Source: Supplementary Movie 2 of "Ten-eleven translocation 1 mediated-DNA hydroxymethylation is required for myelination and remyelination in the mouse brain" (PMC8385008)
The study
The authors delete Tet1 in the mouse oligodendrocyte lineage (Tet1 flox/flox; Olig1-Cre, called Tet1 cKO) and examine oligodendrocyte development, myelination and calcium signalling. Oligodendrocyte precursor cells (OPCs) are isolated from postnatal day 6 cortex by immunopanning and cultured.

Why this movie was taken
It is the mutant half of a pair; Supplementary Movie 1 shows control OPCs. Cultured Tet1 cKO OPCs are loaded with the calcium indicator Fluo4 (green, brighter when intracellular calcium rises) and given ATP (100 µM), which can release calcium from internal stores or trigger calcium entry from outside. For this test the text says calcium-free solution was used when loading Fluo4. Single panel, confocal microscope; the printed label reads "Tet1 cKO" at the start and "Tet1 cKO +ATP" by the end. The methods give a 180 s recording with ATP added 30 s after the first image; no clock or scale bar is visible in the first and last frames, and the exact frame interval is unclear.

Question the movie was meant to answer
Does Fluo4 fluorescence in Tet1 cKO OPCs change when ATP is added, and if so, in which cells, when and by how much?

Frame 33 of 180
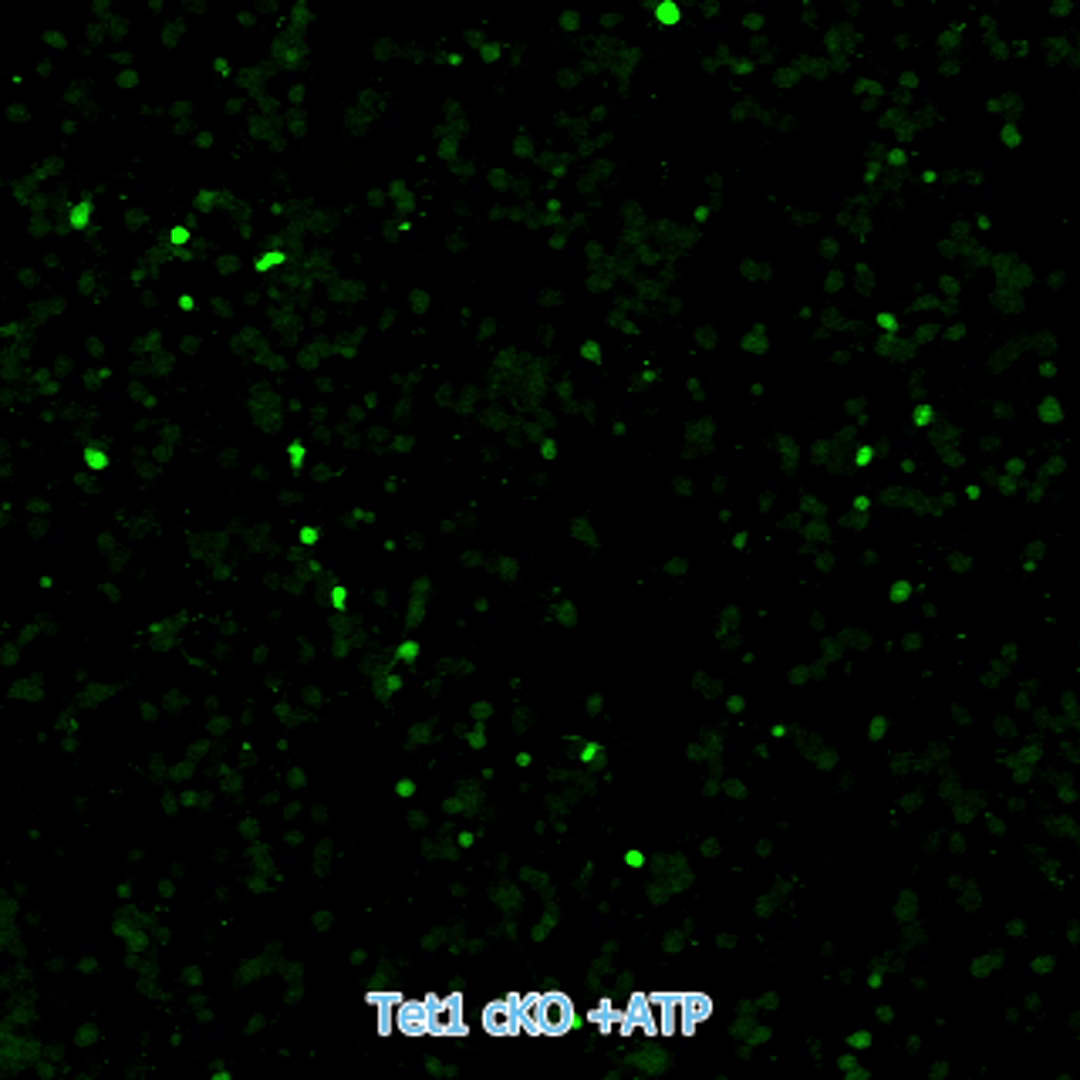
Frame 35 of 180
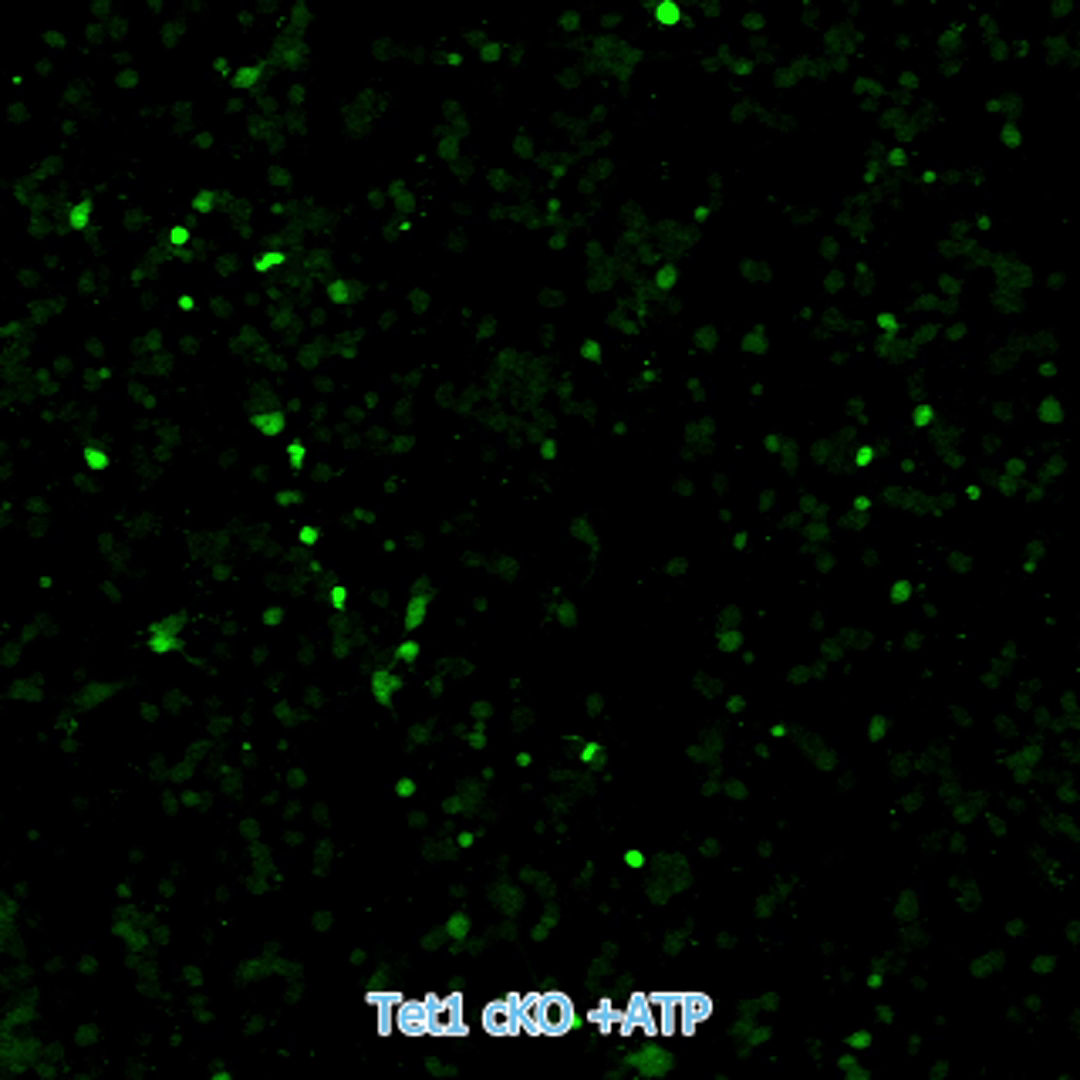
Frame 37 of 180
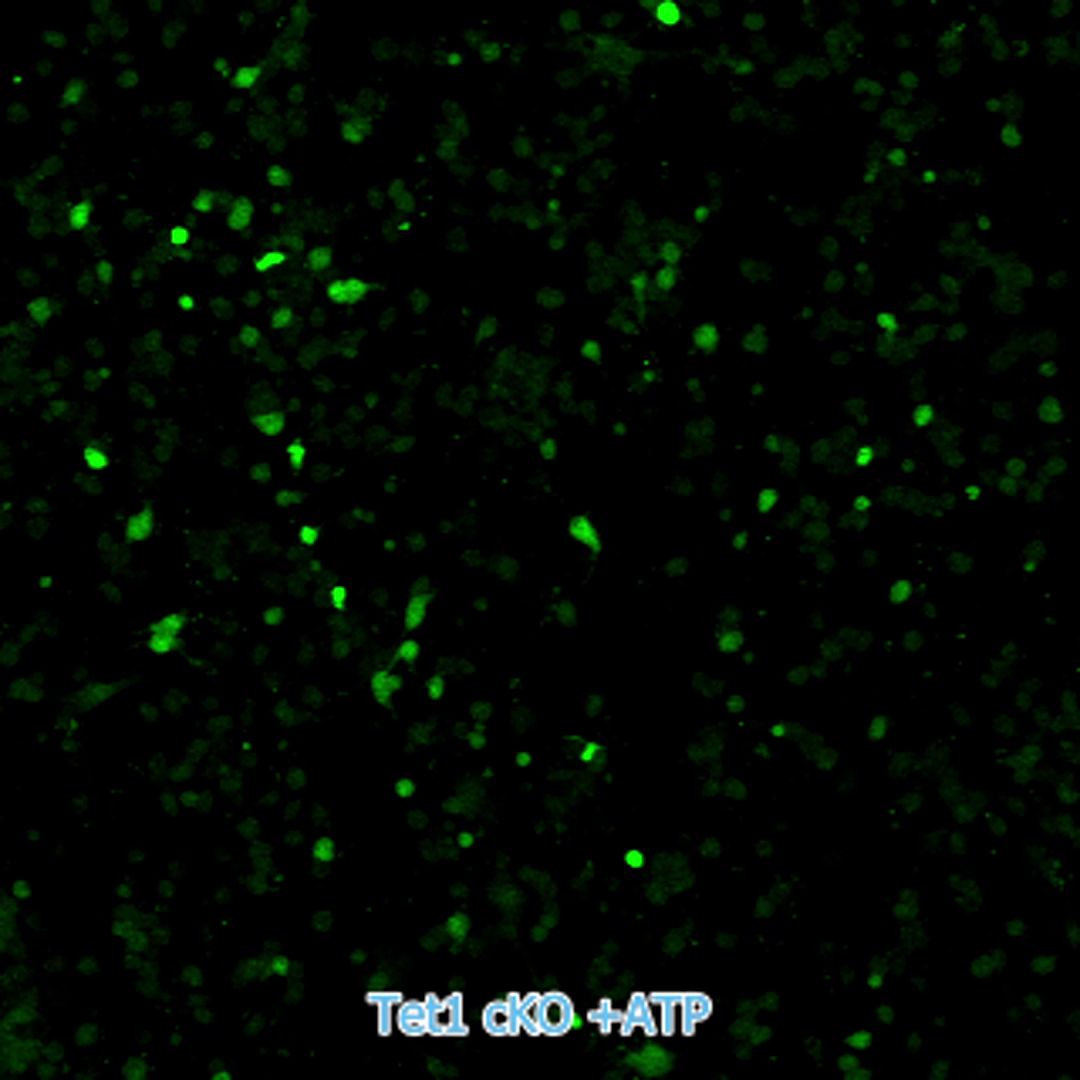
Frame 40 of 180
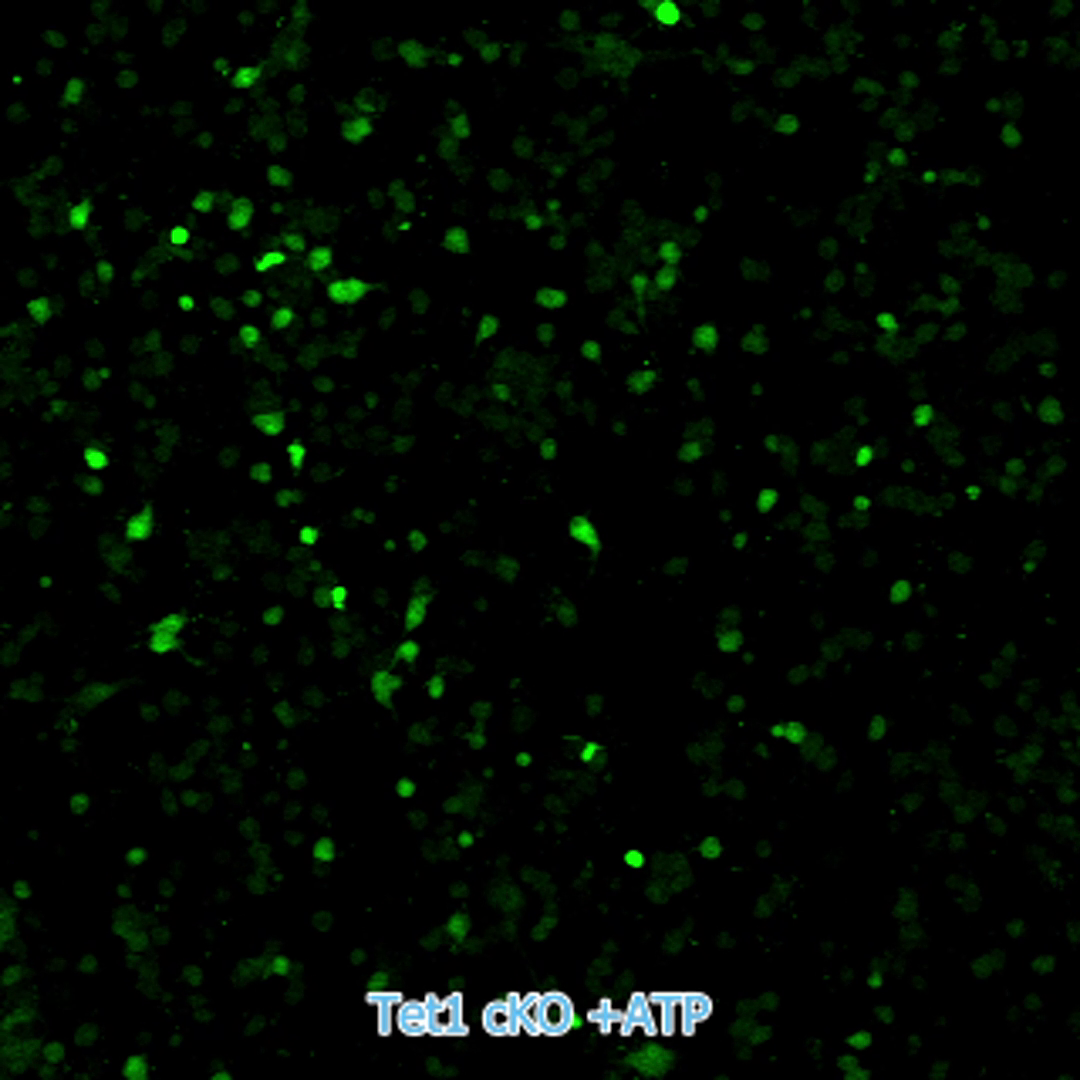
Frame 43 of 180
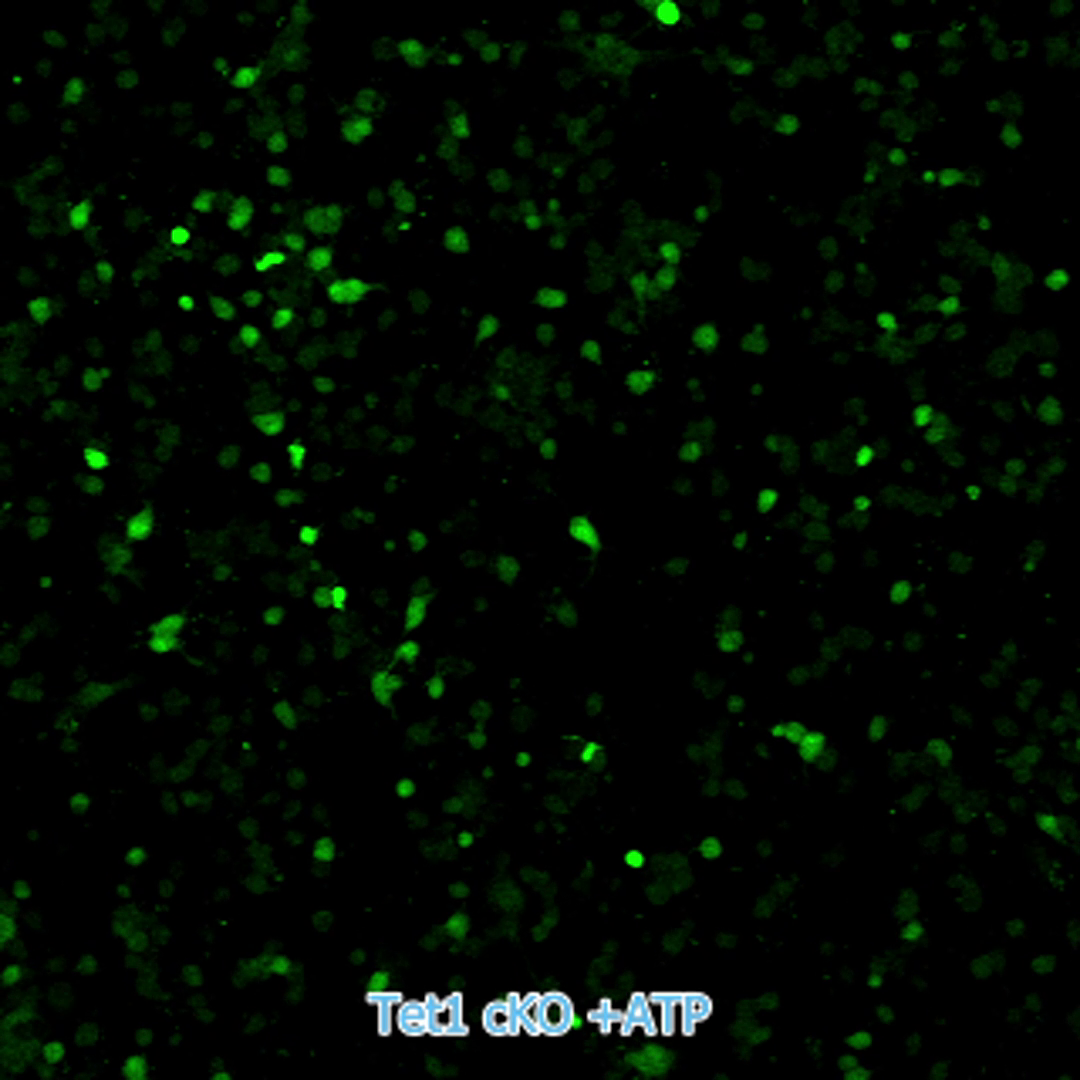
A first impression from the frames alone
ATP response onsets are spread over nearly thirty frames, and later starters climb more slowly. Seen: the first cells rise at frames 31-33 and recruitment is about 95% complete by frame 58. Early responders jump within 1-3 frames, while late ones climb over about ten. Late starters lie among cells that rose many frames earlier. Measured the same way in the summary, 80% of control onsets fall between frames 33 and 41, against about 35-54 here. Established: IP3 receptors open regeneratively, so weak IP3 production or few receptors lengthens the delay and flattens the rise. Inference: many mutant cells sit close to the release threshold, so TET1 loss may reduce the gain of the receptor-IP3-store pathway without abolishing it. Uneven ATP mixing probably contributes, since onsets began mostly on the left, but mixing alone does not easily explain scatter between neighbours.

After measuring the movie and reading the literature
Mutant cells answer ATP at scattered times
In one dish of Tet1-mutant cells, calcium rises after ATP were spread over about two and a half times more frames than in the one control dish, and later cells rose more slowly, but the control follows the same late-is-slow rule, and whether the mutation or the way ATP reached the cells caused the wider spread cannot be told.

Two tests that would name the cause cannot be run: ATP arrival was not traced, and there is one dish per genotype. What follows is therefore a confirmed observation with an undecided cause.

When ATP reaches oligodendrocyte precursors, each cell releases calcium once it passes its own trigger point. The first reader saw that Tet1-mutant cells pass it at very different times and that latecomers climb slowly. Both are right. In 134 clean mutant responders the middle 80% of onsets spans about 14 frames, against 5.7 in 215 control cells, a ratio of 2.4 (CI 1.8-3.1). Rise time lengthens from 2.0 frames in the earliest third to 6.1 in the latest. A segmentation-free grid agrees.

Late-is-slow is not a mutant trait: the link is stronger in control (rho 0.84 against 0.70). Only the wider spread differs.

Part of that spread is spatial. The right quarter of the mutant field starts 6-7 frames late, and 15 of its 31 cells start late yet rise steeply, against 6 of 103 elsewhere and none of 215 control cells. That fits late arrival of ATP, which was added directly to the bath. But it is not the whole story: without the right quarter in both movies the spread is still twice control (CI 1.6-2.6), it is wide within nearly every tile of the field, and slow risers are commoner (36 of 103 against 27 of 215).

For the remainder, slow build-up of the stimulus fits better than a raised trigger point. At the same delay, mutant cells on the left rise faster than control cells (2.2 against 3.0 frames at 35-37), the direction a slow ramp gives in a toy model and a raised threshold does not. Cells with different thresholds under one slow ramp would also scatter between neighbours, so the reader's argument against mixing is not compelling. Yet slow ATP outside and slow IP3 inside would look alike. A reduced gain from TET1 loss stays possible: the paper reports less Itpr2 message and smaller amplitudes, and fewer cells respond here (166 of 443 against 244 of 316).

The paper gives ATP amplitude, not timing. Fig. 9a shows staggered mutant cells without comment; Fig. 9b shows one sharp trace. Rise slope is plotted only for Bay K 8644; Supplementary Fig. 12 has no ATP trace. Large cell-to-cell variation in ATP latency and rise time was already measured in astrocytes (PMC3201978). I call this a new case of a known heterogeneity, with genotype effect unproven. Replicate dishes under fast perfusion with a tracer dye would settle it.

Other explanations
1. Lower gain of the receptor-IP3-store pathway in Tet1 cKO, alone or added (about 30%). For: Itpr2 message and ATP amplitude are reduced in the paper; fewer movie cells respond, 166/443 vs 244/316; spread persists in every well-filled tile; slow risers are enriched on the left (36/103 vs 27/215). Against: one dish each; control shows the same coupling; a simple raised threshold predicts equal rise at equal delay, whereas cKO cells rise faster; Fig. 9b cKO trace is sharp. Slower IP3 production, as opposed to a raised threshold, remains compatible.
2. Different cell mix or health in the cKO culture (about 10%). For: many non-responders and constant saturated objects; slow decay, median half-decay 43 vs 15 frames, unlike the fast cKO decay drawn in Fig. 9b. Needs markers; not testable.
3. Different frame interval between movies (under 5%). For: onset spread and decay are both about 2.5-3 times longer in cKO; Methods interval wording is unclear. Against: responses begin near frame 31 in both.
4. Cell-to-cell relay: no nearest-neighbour similarity in cKO (p=0.23) or control (p=0.28); unlikely.
5. Measurement artefact (drift, amplitude, baseline, estimator): rejected.

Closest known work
Nearest: PMC3201978 (opened at matching passages). Per-cell latency and 10-90% rise time of Fluo-4 responses to ATP and other agonists in cultured astrocytes at several doses, with large cell-to-cell heterogeneity. Same kind of measurement and heterogeneity. Different: astrocytes, no Tet1; I saw no latency-rise correlation in those passages. Left as new: the count in OPCs, and the unreplicated cKO-control difference.
PMC11132048 (opened at passages): Itpr2 cKO OPCs, 100 µM ATP in calcium-free solution, smaller responses; onset spread not mentioned there; figures not seen.
PMC3355174 (opened at passages): Noc2 loss impairs agonist-evoked calcium rise in acinar cells; its latencies are for exocytosis.
PMC8385008: source paper, opened.
PMC8185117, PMC8492996, PMC8302619, PMC8578705: search results only, not opened.

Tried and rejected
Drift and jump (registered). Repeated frames (frame differences never zero). Saturated objects (excluded). Amplitude and baseline: spread is wider in cKO in every matched bin, though control has only 6 cells in the lowest baseline bin; within the dimmest control bin (22 cells) the onset-rise link is weak (rho 0.13). Onset definition: rho 0.58-0.64 in cKO, 0.70-0.74 in control by two other definitions. Relay between neighbours: not found. Right-side delay as the whole cause: rejected, 2.0-fold spread remains. Raised threshold alone: disfavoured by rise at equal delay, in a toy model only. Responder dF/F was higher in cKO (4.3 vs 2.7), opposite to Fig. 9c, but black-level clipping and display scaling make this unreliable; population mean rise is larger in control. Main-movie baseline autocorrelation returned nan and was not used.

